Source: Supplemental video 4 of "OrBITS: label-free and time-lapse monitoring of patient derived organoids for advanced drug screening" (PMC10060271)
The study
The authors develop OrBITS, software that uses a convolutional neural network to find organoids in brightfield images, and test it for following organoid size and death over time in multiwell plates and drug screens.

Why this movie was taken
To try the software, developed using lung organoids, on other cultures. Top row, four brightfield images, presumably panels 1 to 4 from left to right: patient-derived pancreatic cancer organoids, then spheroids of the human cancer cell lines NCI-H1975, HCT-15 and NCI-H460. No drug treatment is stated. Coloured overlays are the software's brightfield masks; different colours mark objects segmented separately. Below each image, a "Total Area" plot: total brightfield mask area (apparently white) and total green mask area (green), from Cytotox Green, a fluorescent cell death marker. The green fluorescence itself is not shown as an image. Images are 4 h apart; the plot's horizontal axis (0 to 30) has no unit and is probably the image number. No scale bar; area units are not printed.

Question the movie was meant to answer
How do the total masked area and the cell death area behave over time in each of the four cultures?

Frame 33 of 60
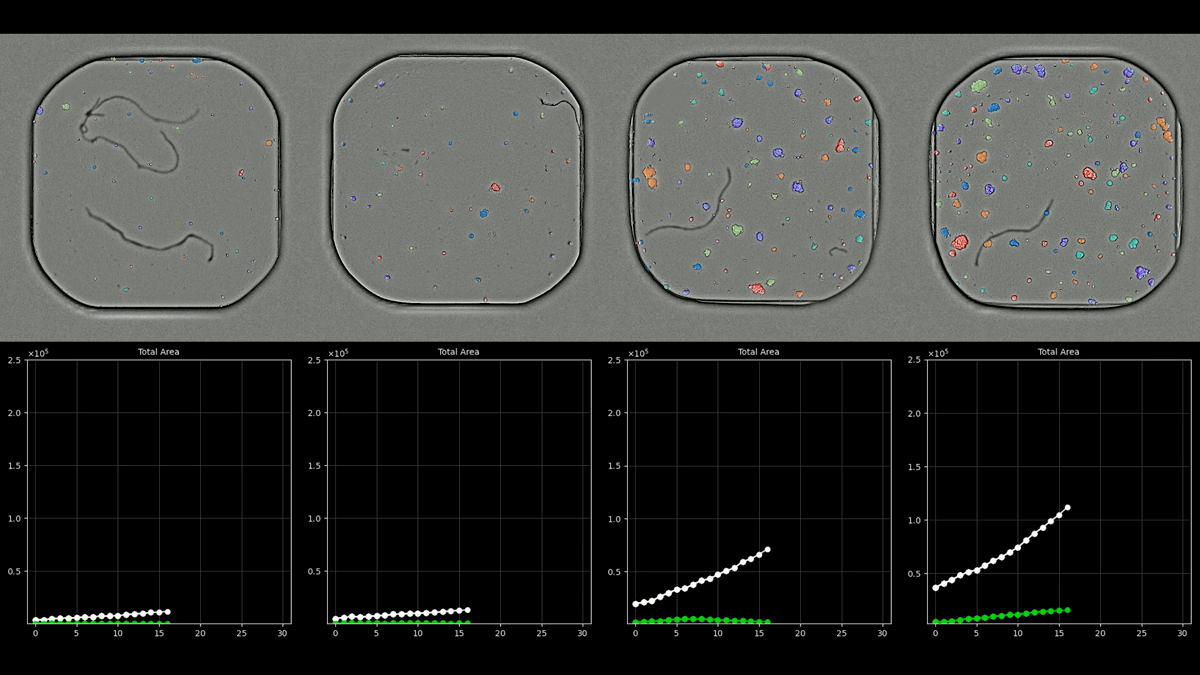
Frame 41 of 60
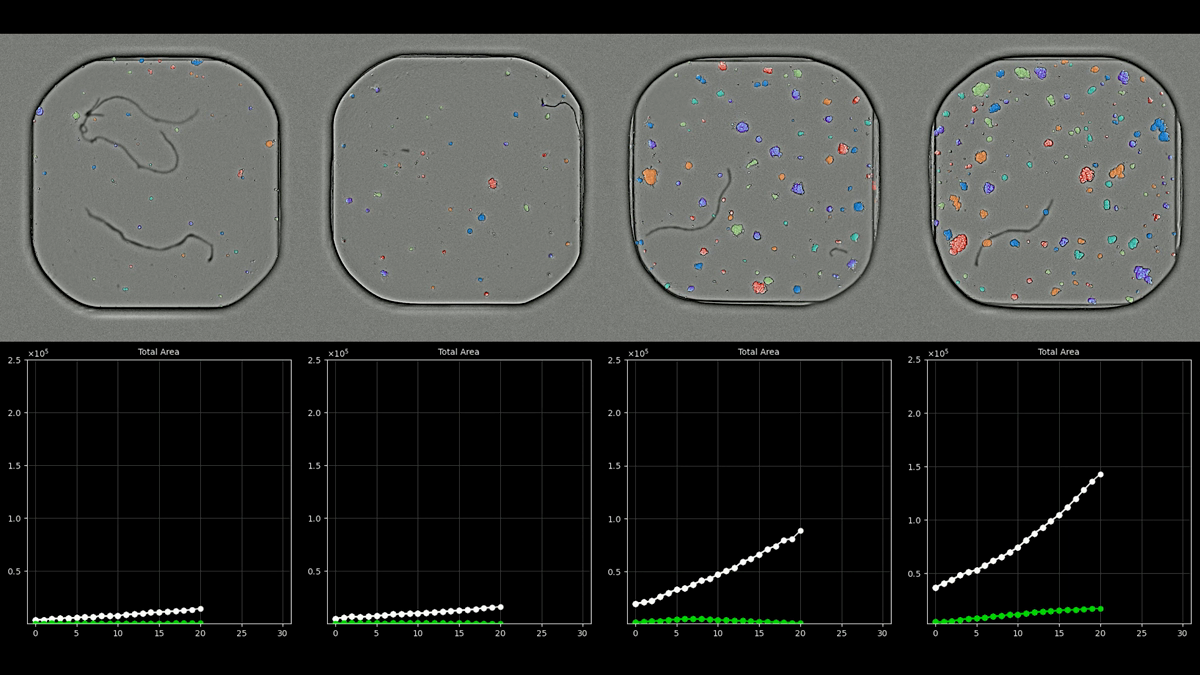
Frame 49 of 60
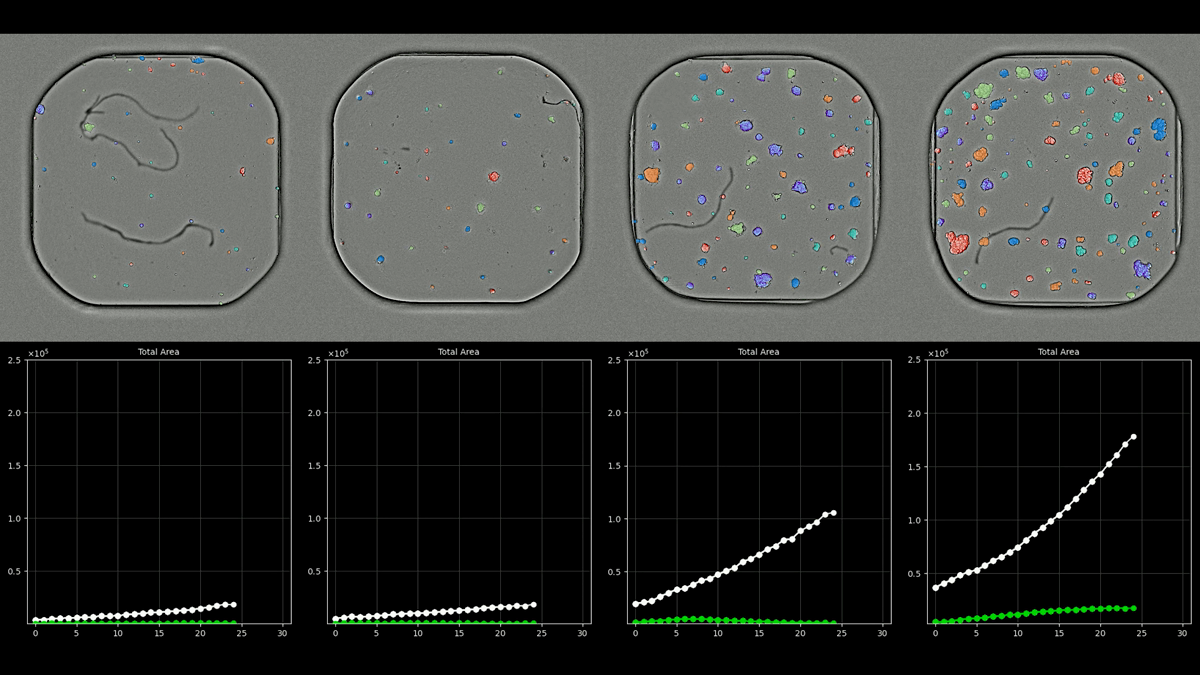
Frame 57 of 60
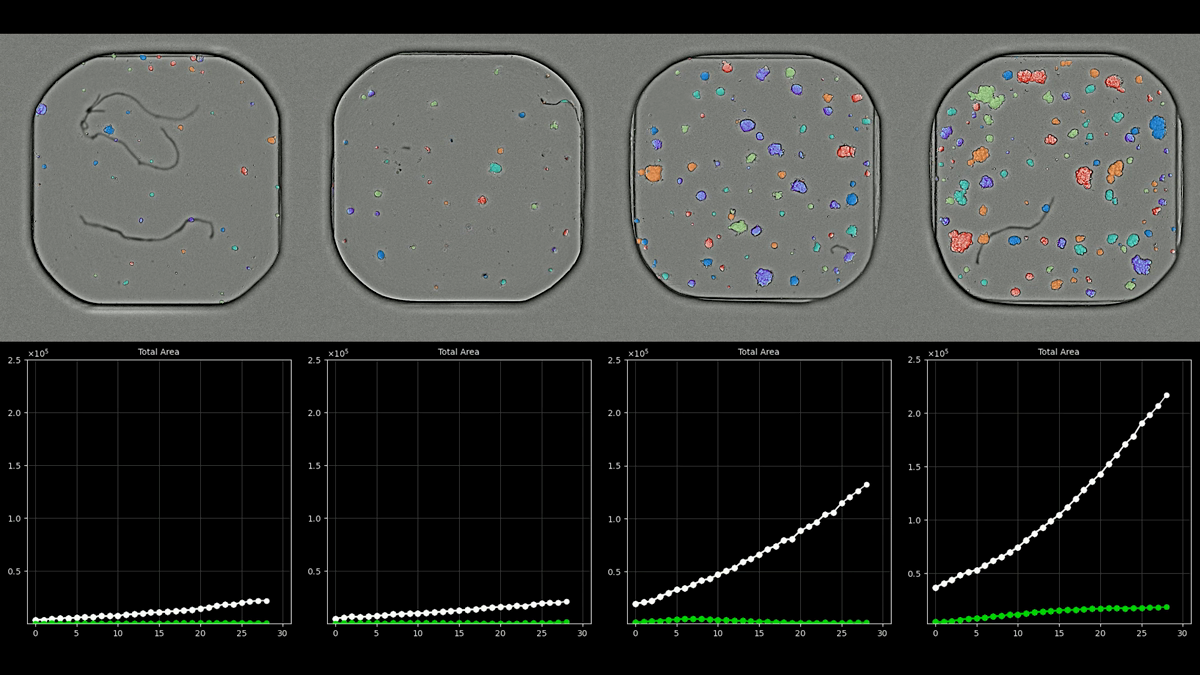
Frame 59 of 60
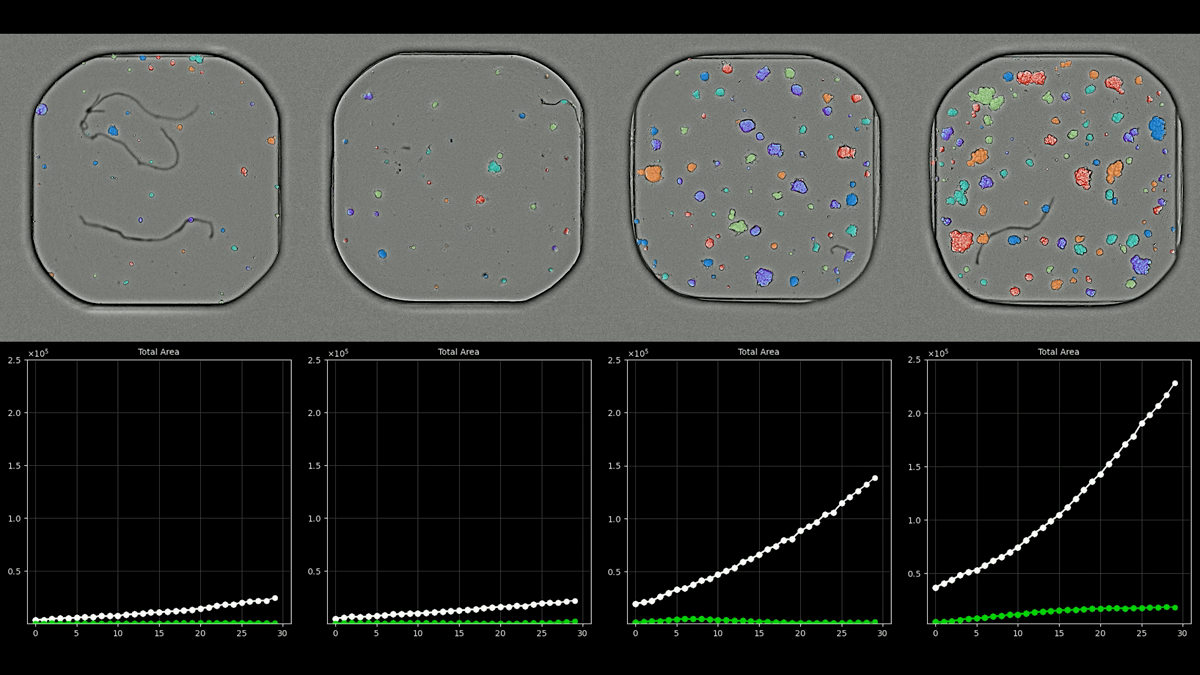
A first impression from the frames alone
One pancreatic organoid makes a long, mostly one-way trip while growing, while its neighbours stay put. Seen: after about 60 h one small organoid leaves its place near the wall, passes the fibre and ends roughly a fifth of the well's width away, larger than before, while organoids on the wall hardly move. Fluid flow or plate handling should shift several free bodies together, so a lone mover suggests either self-driven movement or one unattached body rolling down a slope. Known: the notes cite migration of a minority of chick intestinal organoids. Guess: an asymmetric group of invasive or protrusive cells pulls the body along. The brightfield images cannot show which cells do so.

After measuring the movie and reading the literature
One pancreatic tumour organoid travels while neighbours stay
In one well of pancreatic cancer organoids, one of 18 tracked bodies stayed put for about two days and then travelled steadily for about 50 hours over more than five of its own diameters, while the other 17 and the nearby fibre hardly moved; what drove it is untested.

What drives this movement cannot be tested in the movie: there are no beads, no cell-level images and no inhibitor. What can be settled is whether the movement is real, and it is.

In the pancreatic cancer well, 1 of 18 tracked bodies makes a long trip; the other 17 move at most 5.5 px. Over four wells it is 1 of 152 tracks above 27 px. The organoid starts as an irregular cluster near the upper-left wall and barely shifts for 52 h. Between 56 and 64 h it sets off, reaches full speed by 76 h and keeps it through 11 intervals to 116 h. It covers 54.6 px net, 22% of the well's width and about 5.5 final diameters, with net over path 0.88.

Each image is shown twice, but the real series is continuous and no step exceeds the body's diameter, so the mask did not switch. From 48 to 88 h, fibre, debris and walls stay within about 0.4 px while it moves about 25 px. It does grow on the way, but an organoid on the wall grows as much and moves 3 px, so growth alone does not explain it.

Self-driven movement is the best inference, about 70%. It starts without any plate shift, and when the loose lower fibre jumps left, the organoid goes on to the right at the same speed. One result counts against this: its heading turns at 96-100 h, together with plate shifts, so a rolling body or local flow remains possible (about 25%). Rounding before departure is suggestive but noisy. The proposed invasive group of cells cannot be seen.

Spheroids in the neighbouring NCI-H1975 well also travel (11 tracks, median 11.3 px), though part of that movement is shared. No similar trip was found in four other movies, but tracking failed in video 1, video 7 was not tracked, and the pancreatic domes in video 5 are a weak control.

The paper advertises tracking of organoid movement and lists cell-line spheroids that migrate and merge; the passages read do not mention this organoid. The nearest paper opened reports about one in ten chick gut organoids moving at 10-20 um/h; with an assumed 3.3 mm well this one moves at about 15 um/h. What remains new is one pancreatic example with a late start. Many wells at 10 min intervals with beads, actin labels and a myosin inhibitor would decide the cause.

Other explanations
1. One unattached body rolling or sliding, or carried by a flow felt only above the gel (about 25%). For: it looks rounder when it leaves; its turn coincides with plate shifts at 88-100 h. Against: it starts at about 56-64 h with no plate shift, speed does not change at the shifts, it goes past the fibre knot, and the loose fibre jumps the other way.
2. Gel contraction or bulk flow (under 3%). Against: fibre and debris within about 0.4 px while it moves about 25 px.
3. Drift, focus, display or registration artefact (under 1%). The late shift of about 3 px is common and was corrected.
4. Mask switch between two objects (under 1%). Against: continuous by eye, steps below its diameter.
5. Movement towards a merging partner (a variant of active movement, not separable here). No partner is met by 116 h.

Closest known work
Nearest opened: PMC6514079, chick embryo intestinal organoids in 50% Matrigel. About 10% move directionally at 10-20 um/h (144-458 um in 24 h); most stay or rotate. Same: a minority moves as whole bodies, at a similar speed under my assumed scale. Differs: normal chick gut with myofibroblasts, movement from the first hours, movers often elongated; here human pancreatic cancer, start at about 56-64 h. Left as new: one example in pancreatic cancer and a late start.
PMC10060271 (source, opened): movement of lung organoids and cell-line spheroids noted as a feature.
PMC9885251 (keyword passages): prostate organoids on matrix proteins; abstract concerns spreading.
PMC9645660 OrganoID (abstract opening only): tracks single pancreatic cancer organoids' shape and size.
PMC7892880 (abstract opening only): endometriosis stromal spheroids migrate directionally.

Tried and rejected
Measurements against or weakening the reading: 
- The turn coincides with plate shifts. 
- Rounding is noisy: eccentricity 0.8-0.9 before, then 0.5, 0.7, 0.5, 0.7 at 56-68 h on masks of about 30 px. 
- Speed and area correlate (Spearman 0.79), but both rise with time. 
- The stricter linker of a check did not recover the known mover in well 1 (its area rule broke the track), so its 'at most 4.5 px' for 9 others does not show that there are no other movers; checks did recover it. 
- Whole-well registration under-corrects the late shift by about 1 px; a check uses wall and fibre patches instead. 
- Raw brightfield tracking of videos 1 and 2 linked only 4 and 36 bodies; the authors' drawn tracks seem to contain linking jumps. 
- Video 5 is a weak control: lower magnification, stiff domes, registered to the organoids themselves. 
Six searches on whole-organoid or cluster migration found no matching pancreatic report; they match titles and abstracts only.

